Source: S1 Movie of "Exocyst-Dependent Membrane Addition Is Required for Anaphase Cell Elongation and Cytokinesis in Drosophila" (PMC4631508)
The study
The authors examine cell division in Drosophila male germline cells, comparing wild type with onion rings (onr) and funnel cakes (fun) mutants, which carry mutations in the exocyst subunits Exo84 and Sec8. The exocyst is a complex that tethers vesicles at the plasma membrane.

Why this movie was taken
It is the wild-type control for equivalent movies of the two mutants. Primary spermatocytes from dissected larval testes express Sqh-GFP, the regulatory light chain of non-muscle myosin II fused to GFP; brighter signal means more tagged myosin II. Single greyscale panel, fluorescence only, with no separate membrane, spindle or DNA marker. Each frame is a maximum projection of 11 optical sections 1 µm apart, taken with a 63x objective on a Zeiss Axiovert microscope. Imaging starts at about the beginning of anaphase and covers anaphase and telophase; 27 frames, one per minute, printed clock (min:s) 00:00 to about 26:00. No scale bar is visible in the frames supplied. Several cells may be in view.

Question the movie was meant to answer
Where is myosin II in a wild-type spermatocyte during anaphase and telophase, and how do its distribution and the cell's shape change over time, if at all?

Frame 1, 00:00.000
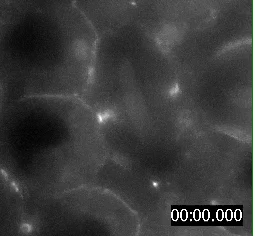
A primary spermatocyte is a large, rounded germ cell that divides by meiosis within a cyst of sister cells. In animal cells generally, the anaphase spindle activates RhoA at the equatorial cortex; Rho kinase then phosphorylates the myosin regulatory light chain (Sqh), and myosin II filaments assemble with actin into a contractile ring. As the ring closes, the cell needs extra surface membrane, which vesicle traffic is thought to supply. The exocyst mutants test that link, and this wild-type cell sets the normal timing and extent of constriction.

At time zero, Sqh-GFP shows no continuous furrow or finished ring in the central cell. Much of the myosin is still dispersed in the cytoplasm, with dim regions probably marking where the spindle or organelles exclude it. Two bright patches face each other across this cell, and could be early equatorial myosin seen at opposite edges, though accumulations at contacts with neighbours would look similar. A cell cut off by the field edge has broader cortical bands on two opposite sides, so it too may be entering anaphase. Thin lines of myosin follow other cell borders, while compact spots and a small ring may be older intercellular bridges (ring canals). Later ingression at the paired patches would identify them as the furrow.

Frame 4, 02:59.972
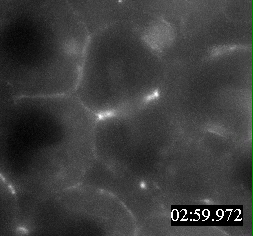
The central spermatocyte is now in cytokinesis: its equatorial myosin is working as a contractile ring and drawing the cortex inward. The two Sqh-GFP patches, tentatively called equatorial earlier, approach each other from both sides once the drift of the field is allowed for. Their outer edges, which mark the furrow, close by about a fifth over three minutes, more slowly in the first minute than in the next two. That ingression identifies them as opposite edges of one furrow.

A faint band of myosin now joins the patches, as expected for a ring seen nearly edge-on, with its near and far arcs projected between the brighter sides. The patches have lengthened along the division plane, so the gap between them shrinks faster than the furrow itself. The diffuse central streak has faded. Summed over the equator, Sqh-GFP rises by more than half while the surrounding cytoplasm hardly changes, so shrinkage of a fixed amount of ring would not explain it. Either myosin is being recruited, or the arcs are coming within the imaged depth; the frames cannot separate these.

The partly visible neighbour keeps its two cortical bands, the lower one shorter and dimmer, but its ingression remains unclear.

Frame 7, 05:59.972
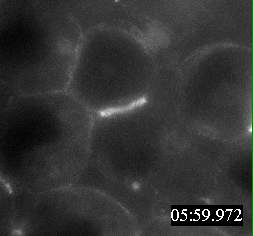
The central spermatocyte keeps constricting: its myosin ring narrows by about a quarter in three minutes, with no clear slowing since the previous interval, and both sides move inward about equally once drift is allowed for. Myosin now runs as an almost continuous bar across the division plane, its middle rising from a small fraction to about two-thirds of the brightness of its ends, which supports a closed ring seen nearly edge-on. The summed signal along the bar barely changes, so the shrinking ring is probably packing the myosin it already has into a shorter circumference. That fits bleaching-recovery work on spermatocytes, where Sqh exchanges little during constriction (PMC8870657), although arcs coming within the imaged depth may also contribute.

The upper daughter half has rounded up, with only faint myosin along its cortex, so contractile myosin remains concentrated at the equator. Its darker cytoplasm is weak evidence for recruitment, since borders elsewhere dim too, as in bleaching.

The partly visible neighbour also rounds, but its two cortical bands fade without converging, which weakens my suggestion that they marked a furrow. A bright focus now appears at the field edge; it could be that cell's real furrow, mostly out of view.

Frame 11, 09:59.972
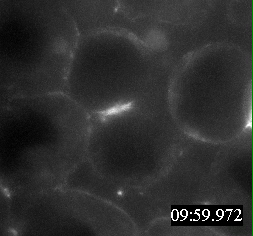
The central spermatocyte is still constricting, but more slowly: its myosin ring narrows by about a third over four minutes without a pause, so each minute now removes less diameter than before. In *C. elegans* embryos the closure rate changes when the ring meets the spindle midzone (PMC6063732), and midzone resistance or limits on membrane supply could contribute here, though neither is visible. The side away from the left-hand neighbours appears to travel farther across the field, but the ring stays near the middle of the two daughters, so most of that difference is the cell drifting and closure is roughly even.

Myosin now peaks across the middle of the bar rather than at its ends, and the band is broader and forked at the end nearest the left-hand neighbours. A slight tilt of the ring, or myosin on the cortex flanking it, could explain this. Both daughter halves are rounded, with little cortical myosin.

The partly visible neighbour is now a clear oval whose flattened side carries a lengthening bright band at the field edge. It is probably one half of another dividing spermatocyte, so my suggestion that its two earlier cortical bands marked a furrow was likely wrong.

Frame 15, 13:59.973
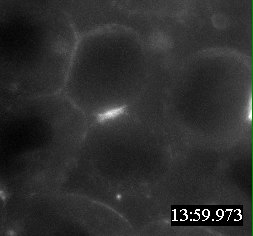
The central spermatocyte is still constricting, but its furrow is slowing further. The myosin ring narrows by about a fifth over four minutes, less than over the previous four, and the last minute adds no clear narrowing. Myosin remains concentrated in a compact bar, brightest near its middle, as expected when the near and far arcs of a small ring overlap. The fork closes within a minute, but a small bead of myosin is left at the same end at 12:00 and 13:00, and that end is still broad at 14:00. A structure there, perhaps the ring's near side or a fold of flanking cortex, therefore probably persists.

*Drosophila* male germ cells normally stop short of full closure and keep the ring as an intercellular canal. This slowing could be the approach to that arrest, or increasing mechanical resistance; a true plateau would need several more minutes to show.

The daughters stay rounded and low in cortical myosin; their outlines brighten and dim with focus, so I read no cortical change into them. The neighbour's bright band at the field edge ends up shorter, supporting a second constricting ring, though most of it lies out of view.

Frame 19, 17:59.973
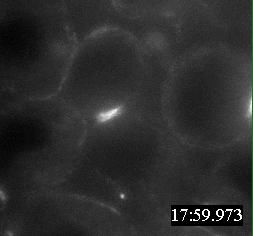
The central spermatocyte's contractile ring has nearly stopped closing but remains loaded with myosin II. Its bar shortens by only about a tenth over four minutes, mostly in the first two, and later changes are no larger than the variation between neighbouring frames. This strengthens the case for a plateau, although very slow closure would look similar over this time.

Sqh-GFP stays concentrated in the ring instead of dispersing, so closure is not slowing because the ring has visibly lost its myosin. Resistance from midzone microtubules packed into the narrow neck, or the beginning of stabilisation into a ring canal, could hold the diameter; neither is labelled here. The bar is now shorter and thicker, broader at the end nearer the left-hand neighbours, probably because the small ring is slightly tilted and its near and far arcs separate in projection.

The daughters remain rounded with little cortical myosin, and the neighbour's ring at the field edge also persists.

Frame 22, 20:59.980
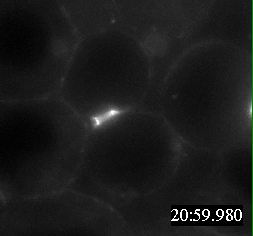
The central spermatocyte's ring shows no measurable closure up to 20:00, its width varying only from frame to frame. The last minute cannot be compared with these, because the focus and brightness of the whole field change at 21:00: cytoplasm everywhere darkens, a compact spot below disappears and the ring sharpens. A plateau therefore remains possible. It would fit the known arrest of *Drosophila* germline rings before full closure, but ring-canal conversion is not shown.

Myosin stays strongly concentrated in the ring. In the sharper view it forms two bright ends joined by a dimmer middle, as expected for an open ring viewed from the side. The end nearest the left-hand neighbours flares into a short crosspiece. That end was already broad in the blurred frames before, so the flare is probably a collar of myosin along the neck that focus has revealed, rather than a sudden reorganisation.

Both daughters now show clear rounded outlines with only faint cortical myosin. The neck no longer lies midway along the division plane between them: it sits toward the left-hand neighbours, as if the daughters had folded together on the other side. The ring has too little width left for uneven closure alone to explain so large an offset. The neighbour's edge signal persists.

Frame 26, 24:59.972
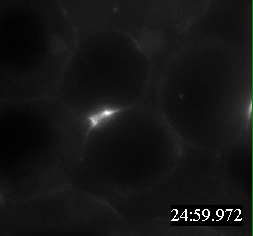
The central spermatocyte's ring has almost stopped closing, while its myosin takes on the shape of a flared neck. The two brightest points, which I take as opposite sides of the ring, move only about a tenth closer over four minutes. They do so in one step between 22:00 and 23:00 and then hold steady for two minutes. The whole bar, including its tapering tip, shortens by about as much, and a small change of focus or tilt could produce a step of this size. Very slow closure and arrest both fit.

The crosspiece nearest the left-hand neighbours persists in every frame, so it is a lasting structure. Its arms curve outward, one continuing into a faint line along the lower daughter's cortex, while the opposite end tapers into the cleft between the daughters. Myosin probably lines the neck where its membrane bends into each daughter's surface.

Strong myosin retention keeps both further constriction and conversion to a ring canal possible. The daughters remain rounded with little cortical myosin, and the neck stays off-centre, toward the left-hand neighbours. The neighbour's edge signal persists.

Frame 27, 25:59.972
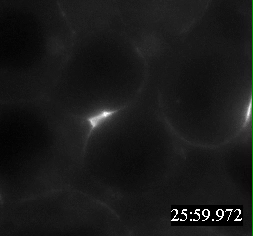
The central spermatocyte ends the movie with a narrow, myosin-rich ring between two rounded daughters, and this last minute brings no measurable closure. The ring's two bright sides stay about equally far apart, so very slow constriction and arrest remain unresolved. By my earlier estimates, the ring has closed to about a quarter of its starting width or less, fast at first and then ever more slowly.

Myosin keeps its flared shape, and the arm running onto the lower daughter's cortex is clearer, which supports myosin lining the curved neck. Other borders sharpen or fade at the same time, so focus rather than new recruitment probably explains this.

The neighbour's rounded cortex can now be followed up to its bright band at the field edge, strengthening the view that this is the furrow of a second dividing cell. Neither ring has visibly shed its myosin; abscission or conversion to a stable ring canal is not shown.

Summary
A dividing spermatocyte partitions its cytoplasm with an actomyosin ring, which must pull the cortex inward while the cell gains enough surface for two daughters. At 00:00 the central cell had two Sqh-GFP patches at opposite equatorial edges and diffuse cytoplasmic myosin. By 03:00 the patches were ingressing, and by 06:00 myosin formed a nearly continuous bar, read as a ring seen edge-on, at about 60% of the starting width. Constriction ran at a roughly steady rate to about 06:00 and then slowed progressively: the ring was near 40% at 10:00, about 30% at 14:00, and between a fifth and 30% at 26:00, depending on whether its tapering tip is counted. After about 17:00 any further closure is close to the limit of measurement.

Both daughters rounded while keeping little cortical myosin. From 21:00, when the view became sharper, myosin outlined a flared neck between them and stayed strongly concentrated there. The neck also came to lie off-centre, toward the left-hand neighbours. A neighbour, mostly out of view, probably divided at a similar time. Full closure, abscission and stable ring-canal formation were not seen.

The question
Myosin II concentrates at the equator, first as paired patches (00:00), then as a furrow-spanning ring (03:00–06:00), and remains in a narrow, flared neck to the end (21:00–26:00). The rest of the cortex carries little. Meanwhile one cell becomes two rounded daughters joined at a deep constriction, with most narrowing by 14:00.

The movie answers this clearly for the central cell's distribution and shape. It answers only partly whether the ring arrests, how much myosin is newly recruited, and how typical one cell is. The summed equatorial signal rises by more than half in the first three minutes, which shrinkage alone would not give, but arcs of the ring entering the imaged depth could. Projection, fading, focus changes and the change of image brightness at 21:00 limit intensity comparisons. Membrane supply and the exocyst's role are not tested here.

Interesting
1. The neck ends up off-centre. Measured against the two daughters, the ring stays near the middle to about 10:00, although drift makes the far side seem to travel farther. By 21:00 the neck lies toward the left-hand neighbours by nearly a fifth of the starting width, more than the remaining closure could produce. The daughters may therefore fold together about the neck, perhaps because neighbours hold one side. Confidence is moderate, because the focus changes at 21:00. Test: image isolated spermatocytes in three dimensions with a membrane marker.

2. Closure slows while myosin stays in the ring. Midzone resistance, limited membrane or early ring-canal stabilisation could oppose it. In the study's wild-type membrane and tubulin movie, microtubules converge into the narrowing neck, so midzone resistance is plausible. I am confident of the slowing, but not of its cause. Test: extend imaging with tubulin and membrane markers, then cut the ring by laser and measure recoil. Septins and anillin mark both contractile rings and male ring canals (PMC8870657), so a fusome marker entering the ring would be a better sign of conversion.

3. Myosin spreads into a flared collar, with an arm along the lower daughter's cortex, clearest from 23:00. It could support the curved neck or be leaving the ring, although Sqh exchanges little during constriction in spermatocytes (PMC8870657). I am fairly sure of the shape, but overlapping cortices could mimic the arm. Test: three-dimensional super-resolution imaging with a membrane marker, plus FRAP of ring and arm at this late stage.

